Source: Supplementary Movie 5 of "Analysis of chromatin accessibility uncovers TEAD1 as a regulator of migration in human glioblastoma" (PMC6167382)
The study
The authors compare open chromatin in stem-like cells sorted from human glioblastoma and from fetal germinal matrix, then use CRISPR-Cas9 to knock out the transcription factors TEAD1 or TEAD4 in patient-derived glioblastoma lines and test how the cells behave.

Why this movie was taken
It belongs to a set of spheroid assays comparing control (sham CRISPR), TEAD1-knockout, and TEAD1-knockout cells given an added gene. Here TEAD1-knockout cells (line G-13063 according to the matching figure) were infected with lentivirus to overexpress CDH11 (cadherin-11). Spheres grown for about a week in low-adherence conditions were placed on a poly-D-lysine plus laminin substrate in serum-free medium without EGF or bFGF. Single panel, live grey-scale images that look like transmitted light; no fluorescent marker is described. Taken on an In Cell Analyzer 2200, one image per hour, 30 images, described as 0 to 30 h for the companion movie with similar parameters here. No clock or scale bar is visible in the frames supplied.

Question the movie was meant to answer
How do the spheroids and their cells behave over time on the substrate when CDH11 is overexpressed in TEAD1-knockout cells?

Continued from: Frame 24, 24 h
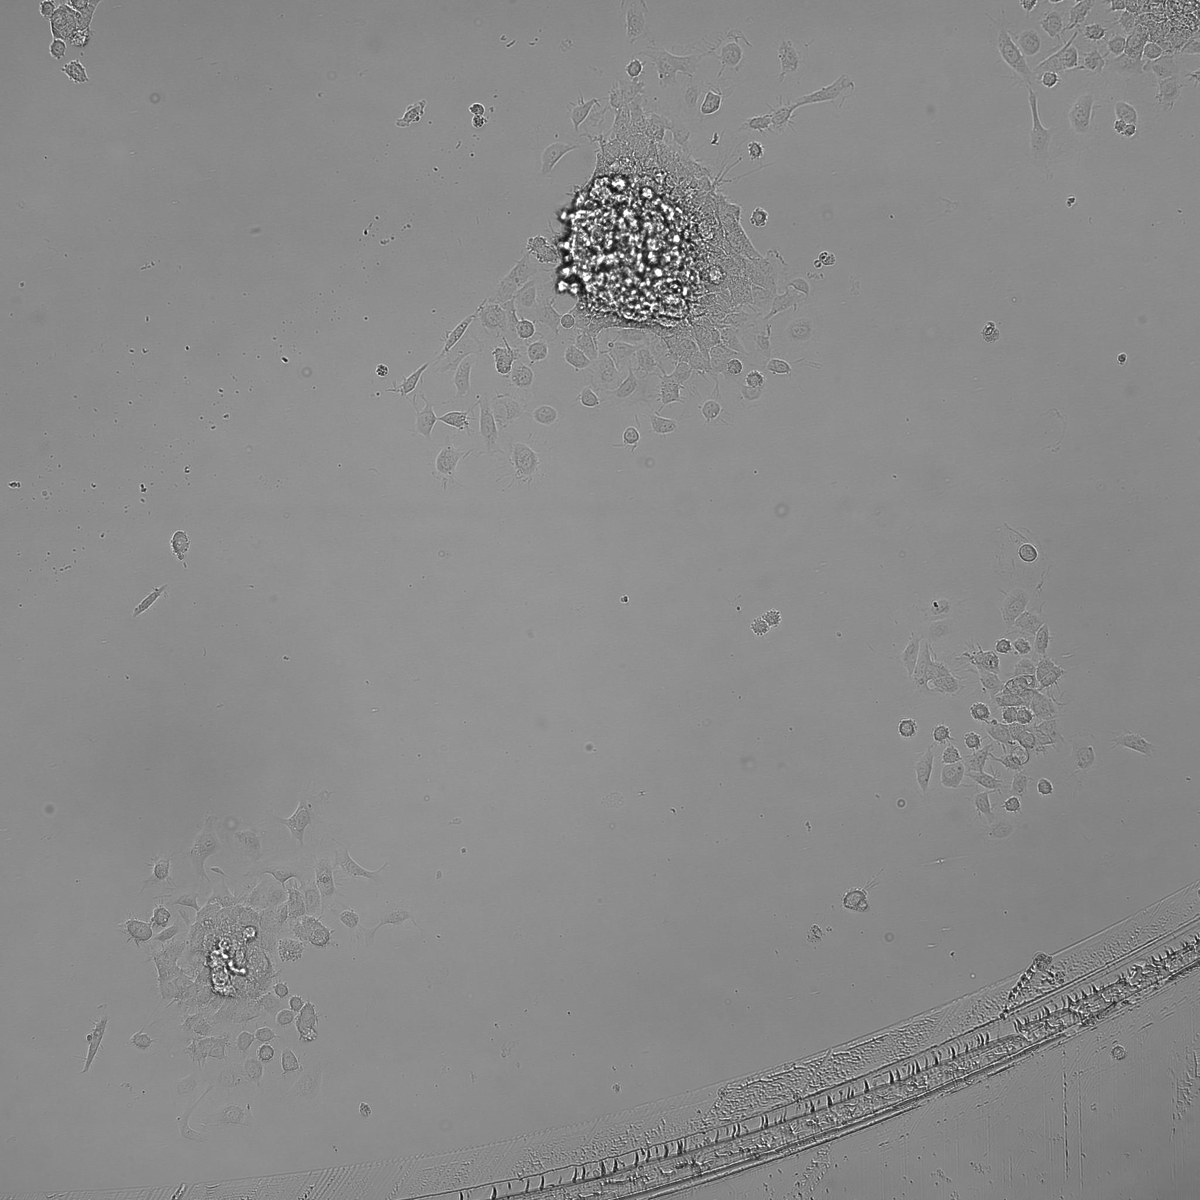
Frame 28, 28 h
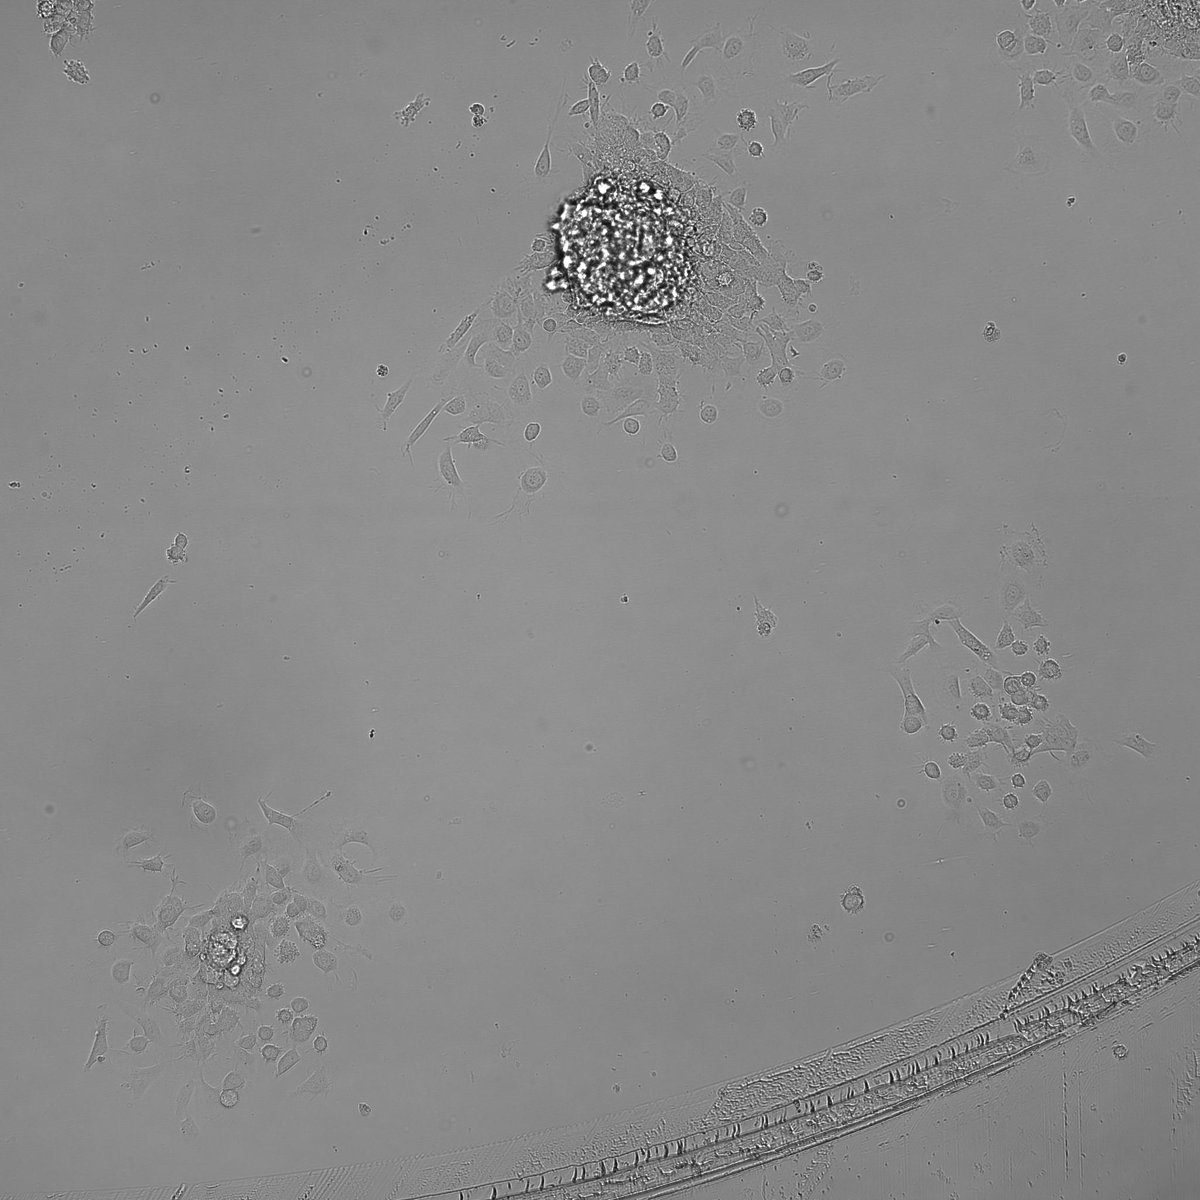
The cells are now breaking up the sheets they first spread as, so scattering reaches close to the cores. The smaller spheroid's flat sheet has opened into separate angular, spindle and round cells with gaps between them, leaving a small raised knot of cells at its centre. The outer skirt of the large spheroid is also splitting into distinct cells, while beneath the core a short column of cells pushes out from about 25 h and loosens at its tip. Traction probably wins first where cells are thinly spread and have few neighbours; the tall core still persists.

In the small island, edge cells have stretched into long spindles bordering bare laminin, but its interior remains crowded with compact round cells, so neighbouring cells differ in grip.

The isolated daughters pressed together or overlapped by 26–27 h, then one extended a spiky process by 28 h while the other stayed compact. Contact thus does not stop renewed protrusion. A cell near the well edge has instead lost its process and rounded. CDH11's role still needs the controls.

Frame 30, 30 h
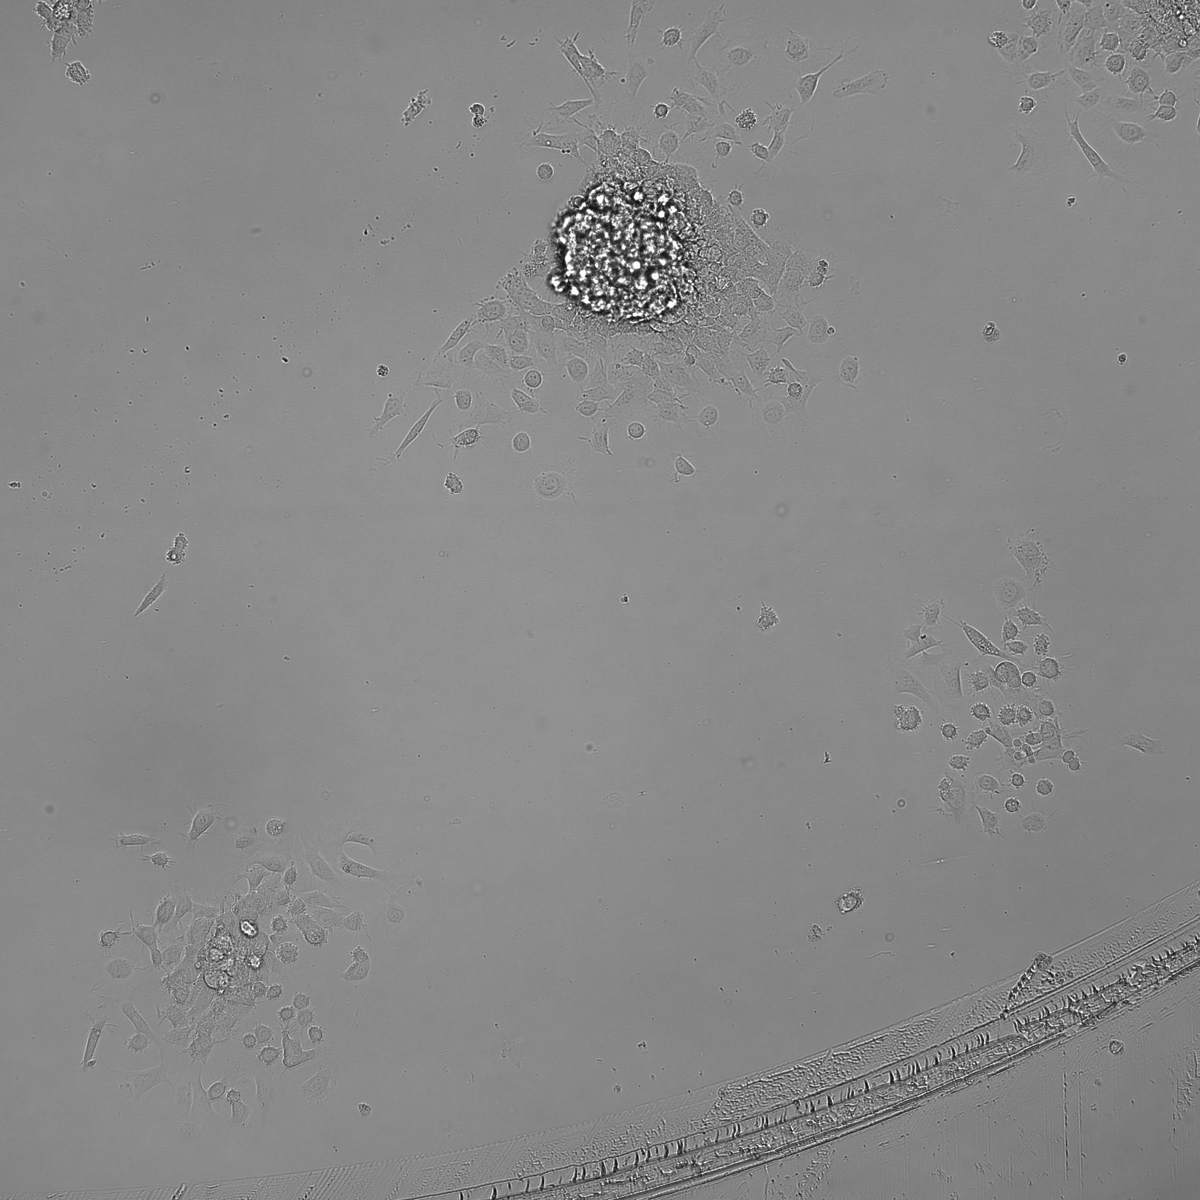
The cells end the recording still cycling between grip and release, and contacts re-form as readily as they break. My 28 h view that the sheets were breaking up now looks too one-way: by 30 h the large spheroid's skirt has closed some of its gaps, the column beneath the core has merged into a broader sheet, and a new thin sheet has spread on the opposite flank.

Beyond it, a cell with long processes withdrew them by 29 h and became a broad, round cell, while a neighbour shrank into a compact, spiky one. The first probably kept its adhesions but lost polarity; the second lost much of its grip. The isolated daughters also retracted their process. In the small island about fifteen cells are now compact and spiky beside a few long spindles, so dispersal there does not mean stable spreading.

At the smaller spheroid, a round, granular edge cell touching a smooth neighbour swelled into a bubbly, lobed mass at 29 h and is replaced by smaller bodies at 30 h; division is possible, but a blebbing or dying cell, or two cells parting, would look alike. Its central knot has loosened further, whereas the large core remains tall. Outgrowth therefore remains possible with CDH11 added, but whether CDH11 changes it needs the control and knockout movies.

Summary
Glioblastoma cells leave a spheroid when integrin grip on laminin and actomyosin traction, both inferred here, outcompete cohesion between neighbours. At 0 h all groups were compact. The smallest spread first: the rosette flattened within 1–2 h and had probably shed a cell by 3 h. The smaller spheroid formed a skirt at 2 h and kept sinking into a sheet. The large spheroid engaged locally at 3 h and had a broad skirt by 6 h, which fits limited early contact with the substrate. From 8 h cells left individually as spindle, pointed and rounded forms, with bare laminin between them by 16 h. One isolated cell divided by 11 h, but how far division adds to outgrowth is not shown. Movement was unsteady throughout: cells extended, retracted, separated and touched again, and from about 16 h more and more of the island's cells became compact and spiky. By 30 h the smaller spheroid and the island were loose populations of cells, while the large spheroid kept a tall core inside a wide fan, with some skirt gaps closed again.

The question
TEAD1-knockout spheroids given CDH11 attach, spread and release many single cells within 30 h, so added CDH11 evidently does not lock the cells together. The companion movies place this between the extremes. In the knockout movie, groups also attach and flatten, but the small ones stay as intact sheets and the largest releases only a few cells; its outgrowth plus core at 30 h covers about 3 times the starting core area, against about 5 times here. In the sham movie, a spheroid of similar starting size to the large one here flattens completely by 16 h and its carpet covers at least 12 times its starting area. CDH11 therefore goes with a partial recovery, clearest in the release of cells from neighbours and weakest in dismantling the large core. This rests on one field each, with different spheroid sizes, and no empty-vector knockout is among the movies. CDH11 level and location are also not visible here.

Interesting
First, isolated cells travelled little. The two daughters born by 11 h extended and retracted repeatedly, yet at 30 h lay within about a cell's width of their birthplace, while cells around the large spheroid reached about 2.5 starting radii from its centre. Neighbours, secreted factors or contact repulsion may sustain outward polarity; CDH11-like adhesion is needed for contact inhibition of locomotion in frog neural crest [PMC3877381]. Confidence is moderate, as few cells were isolated; tracking cells plated at graded densities, with or without conditioned medium, would test it.

Second, the large core did not shrink as its fan grew, whereas the sham core of similar size was gone by 16 h, so size alone does not explain it. Cohesion, poor spreading that CDH11 does not restore, or division replacing departing cells could. The persistence is clear, its cause is not; a division blocker, EDTA or cadherin-blocking treatment and three-dimensional imaging would separate these.

Third, compact spiky cells in the small island rose from about three at 8–11 h to about fifteen at 30 h, beside well-spread ones. They are too many and too lasting to be mostly mitoses. Similar cells are common when TEAD1 itself is re-expressed and rare in the sham field, so they are not specific to CDH11; they could be retracting or stressed, perhaps from transduction. Faster imaging with a nuclear marker, a death dye and CDH11 staining would distinguish these.

